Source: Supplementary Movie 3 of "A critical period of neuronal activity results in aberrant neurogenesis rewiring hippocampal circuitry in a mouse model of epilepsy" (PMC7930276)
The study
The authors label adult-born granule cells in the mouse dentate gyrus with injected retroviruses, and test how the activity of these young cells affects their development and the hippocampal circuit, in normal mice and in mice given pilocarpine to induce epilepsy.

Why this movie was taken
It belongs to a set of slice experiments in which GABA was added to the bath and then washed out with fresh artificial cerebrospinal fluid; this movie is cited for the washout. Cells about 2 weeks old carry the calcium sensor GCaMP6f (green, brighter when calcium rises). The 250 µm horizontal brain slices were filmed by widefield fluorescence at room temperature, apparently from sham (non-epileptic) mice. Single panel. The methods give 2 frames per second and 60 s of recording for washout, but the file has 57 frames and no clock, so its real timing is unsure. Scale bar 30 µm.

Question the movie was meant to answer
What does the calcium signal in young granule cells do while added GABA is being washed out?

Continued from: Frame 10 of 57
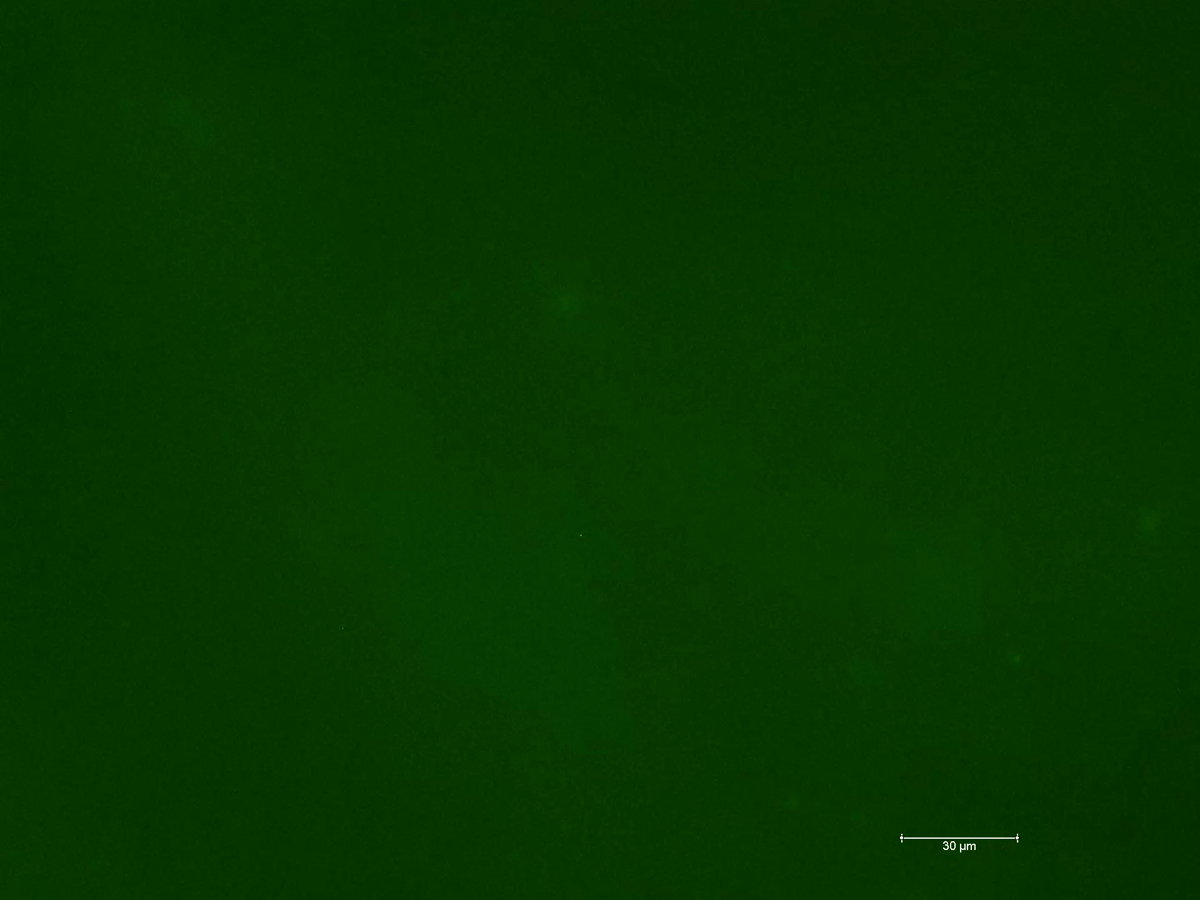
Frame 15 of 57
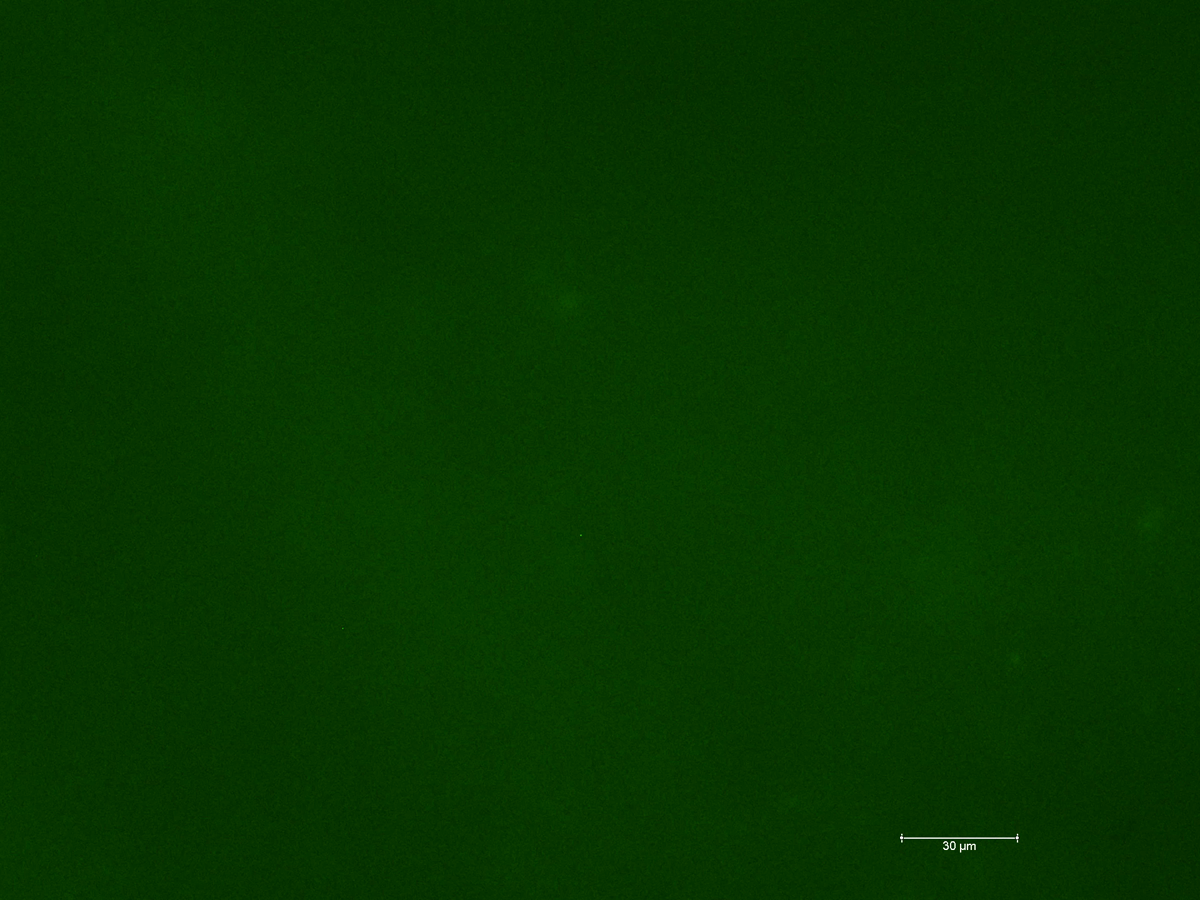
The young granule cells stayed quiet over these five frames, with neither a clear calcium transient nor a shared fall. The most soma-like spot, the smallest one and the weak neighbour persist at about the same level. The distant diffuse spot that looked clearer in the last frame gives no sign of building up, so it is not a cell becoming active. The blocky haze patches are gone too, with no soma or process left behind.

If the timing is about 2 frames per second, roughly 7 s have now passed, or about 15 s if the file spans 60 s. A brief transient already fading at the start should mostly have cleared by now, so the lasting spots are more likely resting sensor signal or autofluorescence, though steady raised calcium is still possible. Any GABA response may have ended before filming: in other work, prolonged GABA desensitizes GABA-A receptors and sustained depolarization inactivates some calcium channels. Quiet cells therefore need not mean that GABA has left.

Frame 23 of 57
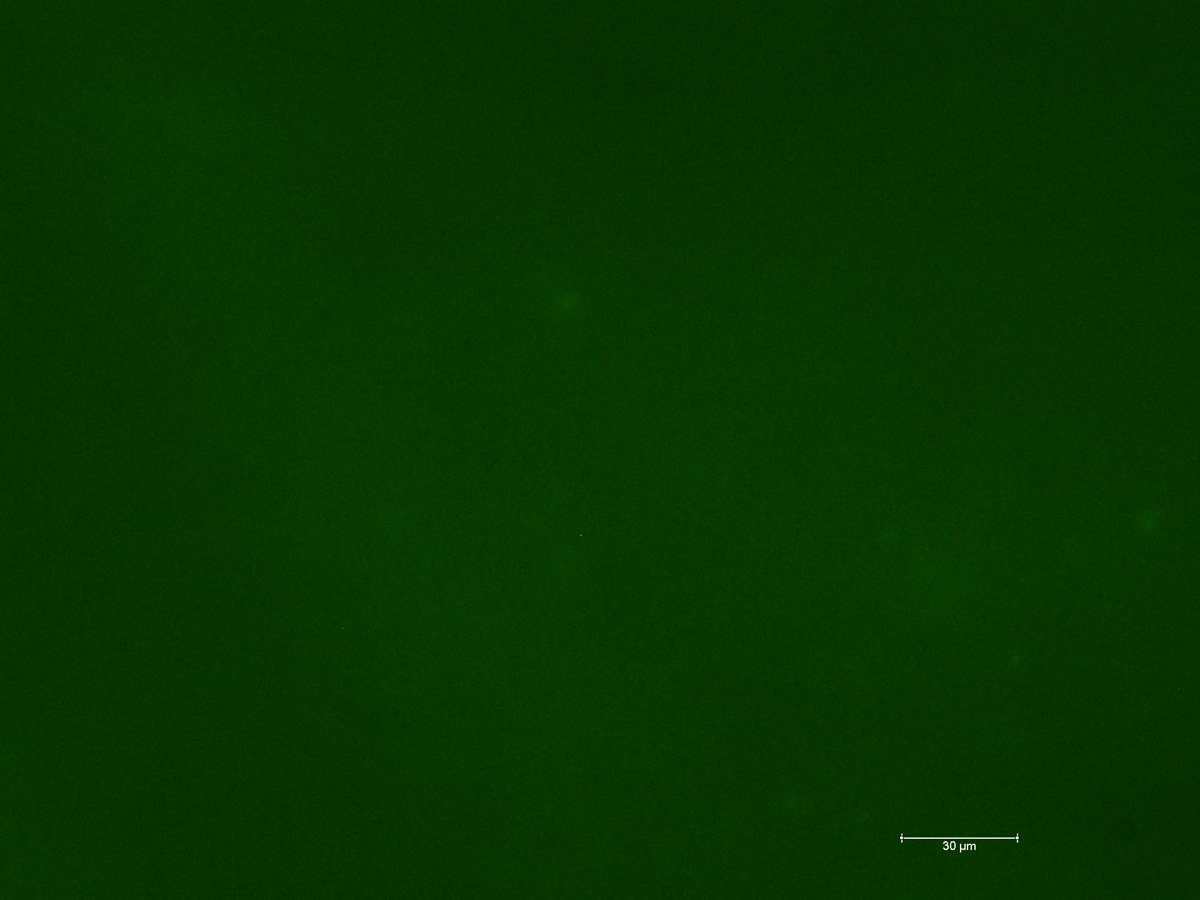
One young granule cell fires a calcium transient in this interval, so at least one labelled cell is alive, carries working GCaMP6f and is active during washout. In frame 17 a thin, curved process and its soma begin to brighten in a patch that had looked empty; in frame 18 the soma stands out clearly, about 8 µm across, with the process running roughly 20 µm from it. The soma then fades over about five frames and is nearly back to its earlier level by frame 23. The process brightens relatively more in the first frame and fades sooner. A thin process has more membrane for its volume, so calcium entry raises its concentration faster and pumps clear it faster; this does not show where the signal started.

The rise within about two frames and the slower decay fit a brief burst of calcium entry, probably through voltage-gated channels during one or a few spikes. Immature granule cells can also produce low-threshold calcium spikes through T-type channels (PMC11974363). The fall, with a time constant near 2.2 frames (about 1 s at 2 frames per second), is slower than GCaMP6f alone, whose half-time is about 0.3 s at 20 °C (PMC5138832), so it probably follows the cell's own calcium clearance. The trigger is not visible: remaining GABA, a synaptic input or intrinsic excitability could each have started it. The broad lasting spots stay flat throughout, so this was a single-cell event and not a field-wide flash.

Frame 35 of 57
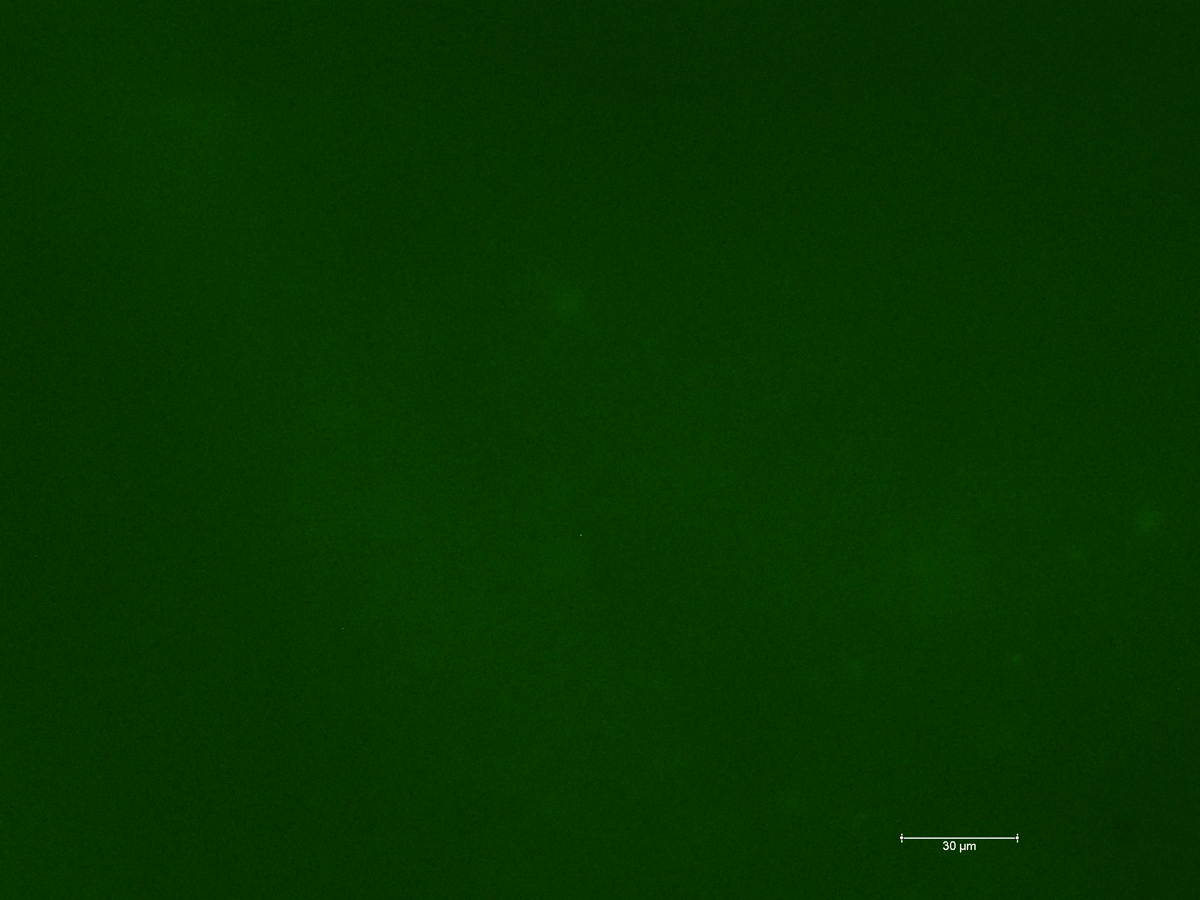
The active young granule cell finishes clearing its calcium and falls silent. The last trace of its transient is gone by about frame 26, and neither its soma nor its process brightens again up to frame 35, so its calcium rises only in brief episodes and is not held up. No other cell starts a transient in this interval, and the broad lasting spots stay level, as autofluorescence or unresponsive material would.

About 17 s have passed at 2 frames per second, or about 36 s if the 57 frames span the full 60 s. Some GABA may still be acting, because granule cells carry extrasynaptic GABA-A receptors that respond to low ambient GABA (PMC3539683). The earlier transient shows that any remaining shunt is not strong enough to silence this cell completely, and the return to a low level shows that GABA is not holding it in steady calcium entry. The quiet gap itself fits a young cell with sparse excitatory input, though calcium alone cannot separate weak drive from a partial shunt.

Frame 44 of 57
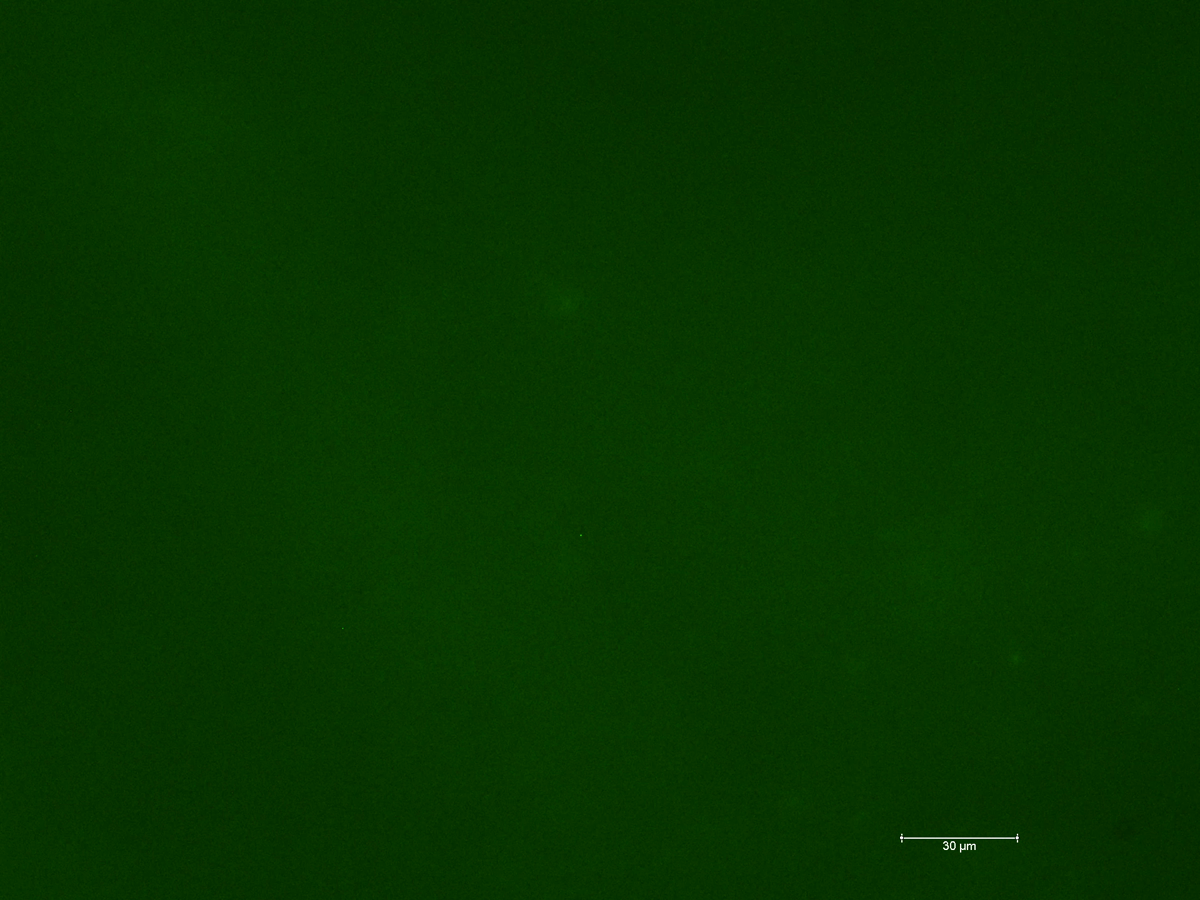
The young granule cell that fired earlier stays silent, with its soma and process at the same low level through this interval, and no other cell starts a transient. The two broadest spots and the smallest one also hold their level.

The silence between episodes tells us that the cell can keep calcium near rest for many seconds, with pumps and exchangers outpacing any leak of calcium inward. A steady GABA depolarization strong enough to keep calcium channels open should instead have left its soma visibly bright. A weak, subthreshold depolarization would not show in GCaMP6f and is not excluded. Bleaching is not imitating a calcium fall here: the lasting spots do not decline measurably, and the active cell was already at its low level when the interval began. The spots' constancy, while the one proven cell has risen and fallen, makes autofluorescence more likely for them than calcium held high.

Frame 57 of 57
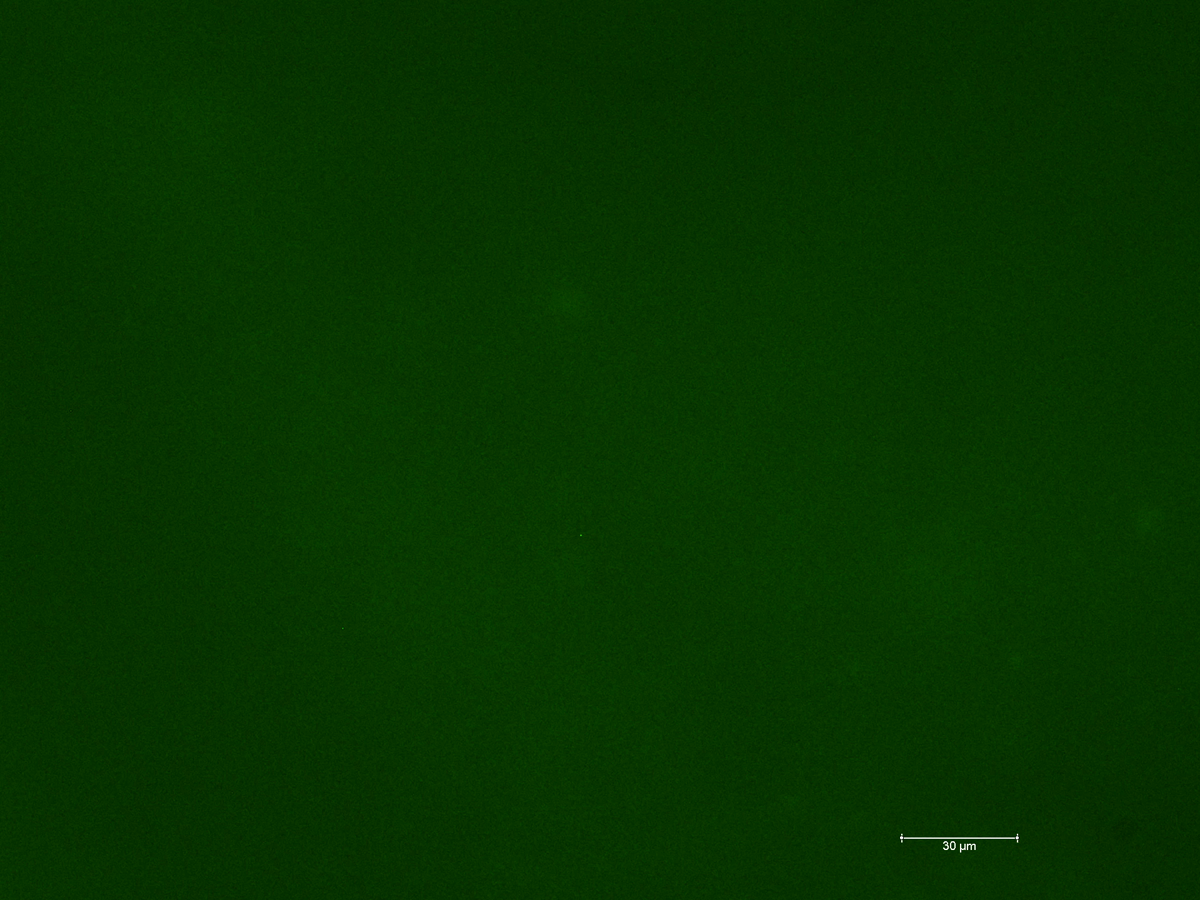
The same young granule cell fires a second calcium transient after a long silence. Its curved process and soma brighten together in frame 51, the soma peaks in frame 52, and the signal fades to its low level by the last frame. The process again reaches its full rise earlier than the soma, and the size and decay are close to those of the first event. Two similar, separated events 34 frames apart (17 s at 2 frames per second, about 36 s if the file spans 60 s) fit intermittent bursts of calcium entry in a healthy cell, not steady calcium entry under GABA. The lasting spots remain flat.

The same soma and process appear in other recordings of this field. In one, presumably during GABA, the cell rises steeply and stays bright to the end, about four times higher than the transients here; in another, presumably before GABA, it fires repeated brief transients. The washout recording therefore shows calcium that has already left the sustained high level and a cell that has regained on-off activity. The fall from the high level happened between recordings and is not filmed. GABA removal explains both the low level and the recovered activity most simply. Receptor desensitization or calcium-channel inactivation could also end a response, but the cell's ability to produce fresh calcium entry argues against calcium-channel inactivation as the whole reason.

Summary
GABA-A receptors open a chloride path across the membrane. In other work, two-week-old granule cells still hold high internal chloride through NKCC1, so GABA can depolarize them and open voltage-gated calcium channels (PMC3539683). The same open receptors can also shunt excitatory input. Calcium falls again once entry stops and pumps and exchangers clear it, and GCaMP6f dims as it does.

During the filmed washout, one young granule cell fired two brief calcium transients from a low resting level. Its soma, about 8 µm across, and a curved process roughly 20 µm long brightened in frames 17–18 and again in frames 51–52, then faded over about five frames each time. Between these events it was silent. No other cell fired detectably. A few narrower spots kept the same glow throughout and are probably autofluorescence or unresponsive material. The broad haze dimmed mostly in the first ten frames, without cell outlines. Frame 57 is about 28 s after frame 1 at 2 frames per second, or about 60 s if the file spans the stated recording.

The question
Largely yes, for one cell. While GABA was being washed out, its calcium signal stayed low and was broken by two short transients, 34 frames apart, each rising within about two frames and decaying with a time constant near 2.2 frames. GABA was therefore not holding calcium high, and any remaining shunt did not silence the cell.

Other recordings of the same field and cell, whose conditions I infer, supply the comparison. In one, presumably with GABA, calcium steps up and stays high to the end, about four times the size of these transients. In another, presumably before GABA, the cell fires repeated brief transients. Washout thus looks like a return from sustained calcium entry to intermittent activity. The fall itself is not filmed, the GABA level is unknown, and one cell cannot show how general this is.

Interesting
First, activity returned as separate bursts with a long gap, and more sparsely than in the presumed pre-GABA recording, which has about four bursts. Residual GABA, sodium or chloride loading during GABA, or chance could each explain this. Confidence is high in the two events and low in the difference in rate. Longer washout recordings of many cells, with and without gabazine, would test it.

Second, the process rises relatively faster and recovers sooner than the soma in both events. Its larger surface for its volume probably explains this, but spike or input origin in the process is possible. Confidence is moderate in the order and low in the cause, because there are only a few frames per event. Faster imaging with T-type channel block or tetrodotoxin would help separate low-threshold calcium spikes from sodium spikes.

Third, the lasting spots stay flat here and also while the neighbouring cell responds in the presumed GABA recording. They are probably autofluorescent granules or unresponsive material; confidence is moderate. Imaging unlabelled slices, or adding a calcium ionophore, would distinguish these.

